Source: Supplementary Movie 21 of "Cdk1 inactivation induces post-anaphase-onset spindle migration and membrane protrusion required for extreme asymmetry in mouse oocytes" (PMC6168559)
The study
The authors film live mouse oocytes, freed of surrounding cells, during the first meiotic division. They study how the spindle, the actin cytoskeleton and the cell surface behave around anaphase, and how these relate to the cell-cycle kinase Cdk1.

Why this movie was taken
It belongs to the measurements of F-actin in oocytes leaving meiosis I; no inhibitor is mentioned for this one. A single oocyte is shown in one panel. Grey is UtrCH-mCherry, a utrophin probe that binds F-actin, shown in monochrome as a single confocal plane. Green is the microtubule spindle, shown as a maximum projection (the dye is most likely SiR-Tubulin, the paper's standard spindle label). Chromosomes are not labelled. The printed clock is hours:minutes relative to anaphase onset (00:00) and runs from -00:30 to 00:35, with frames 5 min apart. No scale bar is visible in the frames supplied.

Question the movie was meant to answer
Does the F-actin signal in the cytoplasm change around anaphase onset, and if so when, and what do the spindle and the cell outline do over the same period?

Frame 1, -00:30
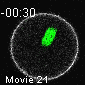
This is a mouse oocyte in late meiosis I, preparing for a very unequal division that will leave a large egg and a small polar body. An acentrosomal microtubule spindle carries the paired chromosomes, a contractile actin cortex lies beneath the membrane, and a sparse actin mesh fills the cytoplasm. In other work on mouse oocytes, formin-2 and Spire nucleate much of this mesh, which helps move the spindle from the centre to the cortex. High Cdk1-cyclin B activity holds the cell in M phase until APC/C triggers destruction of cyclin B and securin, so anaphase begins as Cdk1 activity falls. The experiment asks whether cytoplasmic F-actin changes across that switch.

Thirty minutes before anaphase, the oocyte has a compact, barrel-shaped bipolar spindle, consistent with metaphase. The spindle is already off-centre and roughly radial, with one pole near the cell's middle and the other still well short of the cortex, so migration is probably under way but incomplete; its depth is lost in the projection. UtrCH marks a thin, continuous cortex around a nearly circular cell, with no obvious thick actin cap facing the spindle. Cytoplasmic UtrCH is faint and speckled, close to noise, providing a low baseline for later comparison.

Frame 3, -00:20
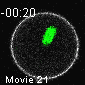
The oocyte holds its metaphase state over these ten minutes. The spindle keeps its length, its barrel shape and its tilt, and it gains almost no ground on the cortex, because the small shift it makes is nearly matched by the whole cell. If migration is still under way, it is slow at this point or runs partly out of the plane, so this interval gives no support for the active migration I suggested earlier.

UtrCH shows no rise in cytoplasmic F-actin and no local thickening of the cortex nearest the spindle, and the cell stays round. Anaphase is only 20 minutes away, and in other work on mouse oocytes cyclin B and securin are already being destroyed well before the chromosomes separate. Cdk1 activity has therefore probably begun to fall here, though nothing in this movie measures it. If so, its early decline has not visibly altered the actin or the spindle.

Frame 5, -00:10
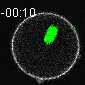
The oocyte is still in metaphase ten minutes before anaphase, but its spindle has crept toward the cortex. The spindle remains one compact barrel of nearly the same length and tilt, so it has not begun the elongation that often accompanies chromosome separation. With the cell's own shift subtracted, the whole spindle has moved outward by about 2% of the cell's diameter, mostly in the last five minutes, and the gap to the cortex has narrowed by roughly 15%. This supports slow pre-anaphase migration, still well short of the surface. Its tubulin signal looks somewhat more solid and its ends more rounded, which could mean more microtubules or simply more dye signal in a projection that is already near saturation.

UtrCH shows no clear rise in cytoplasmic F-actin beyond the speckle, and the cortex stays thin and round, with no cap over the spindle. A small UtrCH-positive tuft sits outside the cortex opposite the spindle; the caption covered that spot earlier, so it cannot be called a new protrusion. A fainter one sits on the cell's flank. If Cdk1 activity is falling, as is likely, it has probably not yet crossed whatever threshold would change the actin visibly.

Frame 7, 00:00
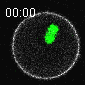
The oocyte has reached the anaphase onset assigned by the clock, and its cytoplasmic F-actin is now rising as the spindle shows the first hint of reorganisation. Mean UtrCH signal deep in the cytoplasm is about a third above its earlier level; it was barely raised five minutes ago, and it lifts in the cell's centre as well as nearer the edge. The cortex away from the spindle dims by about a tenth over the same ten minutes, so a change in exposure or gain cannot explain both. Filaments may be assembling in the cytoplasm as Cdk1 activity falls, or actin and probe may be passing from cortex to cytoplasm; in later work on control mouse oocytes, cytoplasmic UtrCH also rose sharply within minutes of anaphase onset (PMC7341875).

The spindle was still a solid barrel five minutes ago; now its tubulin is patchier around the middle, while both ends stay dense. That fits microtubules beginning to rearrange between separating chromosomes, probably as separase cuts the cohesin on the chromosome arms, but the chromosomes are unlabelled and a single frame of thinning is weak evidence. The spindle has not lengthened and has gained no clear ground on the cortex, so anaphase starts with it still well inside the cell. The cell remains round, with no bulge or furrow, and the tuft opposite the spindle has left the imaged plane.

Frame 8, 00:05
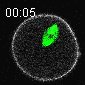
The oocyte is now visibly in anaphase: the spindle has lengthened by roughly a fifth in five minutes, and its tubulin is thinner around the middle, between two dense halves. The midzone thinning persists from onset, which strengthens that tentative reading. Antiparallel microtubule sliding by kinesin motors probably drives this, though the unlabelled chromosomes leave their separation inferred. The spindle has also swung by about ten degrees. Elongation extends both poles, so the inner one moves deeper while the outer one nears the cortex, and the spindle as a whole gains no ground yet.

Cytoplasmic UtrCH keeps climbing, to about half again its metaphase level, so the actin response began with or slightly before the spindle's elongation. The cortex is meanwhile polarising: it has dimmed by about a quarter from its metaphase level away from the spindle but is somewhat brighter over the outer pole. Part of the cytoplasmic gain may therefore be actin or probe released from the wider cortex.

The cell outline also changes for the first time: the cortex beside the spindle has lost its round curve and flattened, narrowing the gap to the outer pole. This could reflect a local change in cortical tension, perhaps from myosin II activity released as Cdk1 falls, but UtrCH does not report myosin, and a small shift in focal plane could contribute.

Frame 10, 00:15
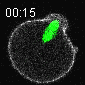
The oocyte is now pushing out the first polar body and carrying its anaphase spindle toward it, mostly in the last five minutes. At 00:10 the cortex over the outer pole was about a third brighter than at metaphase and its flank straighter; by 00:15 a distinct bulge has risen there, with flattened to concave shoulders. This makes a focal shift an unlikely cause of the earlier flattening.

The spindle has narrowed slightly with little lengthening, and both poles have moved outward relative to the cell body, reversing the inner pole's earlier inward move. This is therefore translocation rather than elongation: the spindle's middle has advanced by about 12% of the cell's diameter in ten minutes, roughly two thirds of it in the last five, far faster than before anaphase. The outer pole sits at the bulge's base, and a fine gap crosses the midzone.

UtrCH forms a broad, diffuse mesh in the bulge and is brighter at one shoulder, perhaps an early furrow, though an obliquely cut surface could look similar. Cytoplasmic UtrCH has levelled off at about one and a half times its metaphase value, so the fast movement coincides with the densest cytoplasmic F-actin. In later work this rise is described as propelling the spindle (PMC7341875); cortical contraction driving cytoplasm outward is another possibility, and this movie cannot separate them.

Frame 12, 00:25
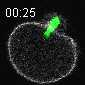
The oocyte has begun cytokinesis: the bulge is becoming a polar body, and its neck is closing in on the spindle. By 00:20 UtrCH already forms a bright band right across the neck, over the spindle, which strengthens the earlier guess of a furrow. The band is probably actomyosin at the furrow seen partly face-on, but it does not prove actin inside the spindle, because tubulin is a projection and actin a single plane.

At 00:20 the spindle straddled the neck at its greatest length but had narrowed by about a quarter, consistent with midzone compaction. Over the next five minutes its inner end retreated toward the neck while the outer pole advanced slightly, so it shortened by about an eighth. The inner half also thinned, consistent with microtubule loss there. Nearly two thirds of its length now lies on the polar-body side of the band, up from about two fifths.

The egg's shoulders are convex again, suggesting a re-tensed cortex. The polar body's UtrCH has roughly halved since 00:15 and lacks a sharp rim, so the body may be tilting out of the imaged plane or losing cortical F-actin. Cytoplasmic UtrCH in the egg stays about half above its metaphase level, so the increase outlasts the spindle's fastest movement.

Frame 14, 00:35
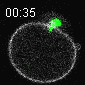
The oocyte is now completing its unequal division: the polar-body neck has tightened a little further and the spindle is collapsing through it. The spindle appears shorter by nearly a third, faster in the first five minutes, mainly because its inner end retreats to the neck. Its egg-side half thins into a frayed tail while the polar-body half becomes a compact mass, so microtubules are probably depolymerising on the egg side. The spindle's axis also turns by about ten degrees and its outer end draws back slightly, so tilting of the polar body out of plane could account for part of the shortening. Tubulin still crosses the neck, probably as an early midbody, so separation is unproven.

The UtrCH band still spans the neck, and the egg has rounded up. The protrusion on the egg's flank, present earlier, is back in the plane and now larger and outlined by UtrCH, perhaps a bleb driven by cortical tension.

Cytoplasmic F-actin is now subsiding: UtrCH has dropped from about one and a half times its metaphase level to about a third above it, while the egg's cortex has regained part of the brightness it lost. That partial recovery argues against bleaching as the main cause of the decline, and fits actin or probe returning to the cortex, as well as cytoplasmic filaments disassembling once the spindle has been moved.

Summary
This mouse oocyte divides unequally by combining an acentrosomal microtubule spindle with two actin systems, a contractile cortex and a cytoplasmic mesh. Probably as Cdk1 falls, it separates its chromosomes, raises cytoplasmic F-actin, moves the spindle outward and changes its surface mechanics, though the movie measures neither Cdk1 nor tension.

From -00:30 to -00:10 the oocyte held a compact metaphase spindle that crept slowly outward but stayed well short of the cortex. At 00:00 the spindle's middle thinned slightly and cytoplasmic UtrCH rose. By 00:05 the spindle had elongated at both ends and one flank of the cell had flattened. Between 00:05 and 00:15 the whole spindle advanced by about 12% of the cell's diameter and the cortex over its outer pole bulged, so a clear part of its migration came after anaphase onset. Pushing by the denser actin mesh or cortical contraction driving cytoplasmic flow could explain this. By 00:20 the spindle straddled the polar-body neck. From 00:25 to 00:35 the neck narrowed, the spindle shortened into the polar body and the egg rounded up. Microtubules still crossed the neck at the end, so full separation was not seen.

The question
Yes. In this oocyte, mean cytoplasmic UtrCH was steady from -00:30 to -00:10, barely raised at -00:05, about a third above that baseline at 00:00 and about half above it from 00:05 to 00:25, then fell to about a third above by 00:35. The speckle hides this by eye. The rise appears across the deep cytoplasm while the background outside stays flat and the cortex away from the spindle dims by about a quarter, so neither gain nor bleaching explains it. The exact size is uncertain, because the displayed cytoplasm sits near the black level, and this is one plane of one cell. Later work on other control oocytes found the same sharp rise at anaphase onset (PMC7341875). In a companion movie of this study, cytoplasmic UtrCH also rises and the cortex dims soon after flavopiridol is added, which fits falling Cdk1 activity as the trigger.

The rise begins with or just before spindle elongation (clear at 00:05) and flattening of the flank (00:05). It is at its plateau when the spindle moves fastest and the bulge forms (00:10 to 00:15), and it is subsiding as the neck tightens around a shortened spindle (00:35).

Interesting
1. Cytoplasm and cortex change in opposite directions: the cytoplasm brightens as the cortex away from the spindle dims, and both partly reverse by 00:35, while the cortex over the outer pole brightens before it bulges. Actin may be moving between pools, or free probe may be released from the cortex. Confidence is moderate. Total F-actin staining at fixed times, and photoactivated actin in the cortex, would test it.

2. The spindle collapses unevenly: at 00:35 its egg-side half is a frayed tail and its polar-body half a compact mass. The two sides may differ in microtubule stability, or the egg may reuse tubulin for the next spindle. Confidence is moderate to low, given the saturated projection and possible tilt of the polar body. Photoactivated tubulin and EB3 tracking on each side, in three dimensions, would test it.

3. A UtrCH-labelled protrusion is visible on one flank from -00:15 in several frames, and is a larger, outlined blister at 00:35. Since the probe is presumably made in the oocyte, attached debris is less likely than oocyte membrane, perhaps a weak cortical site that swells under tension. Confidence is low. Membrane dye with mild myosin inhibition would test it.

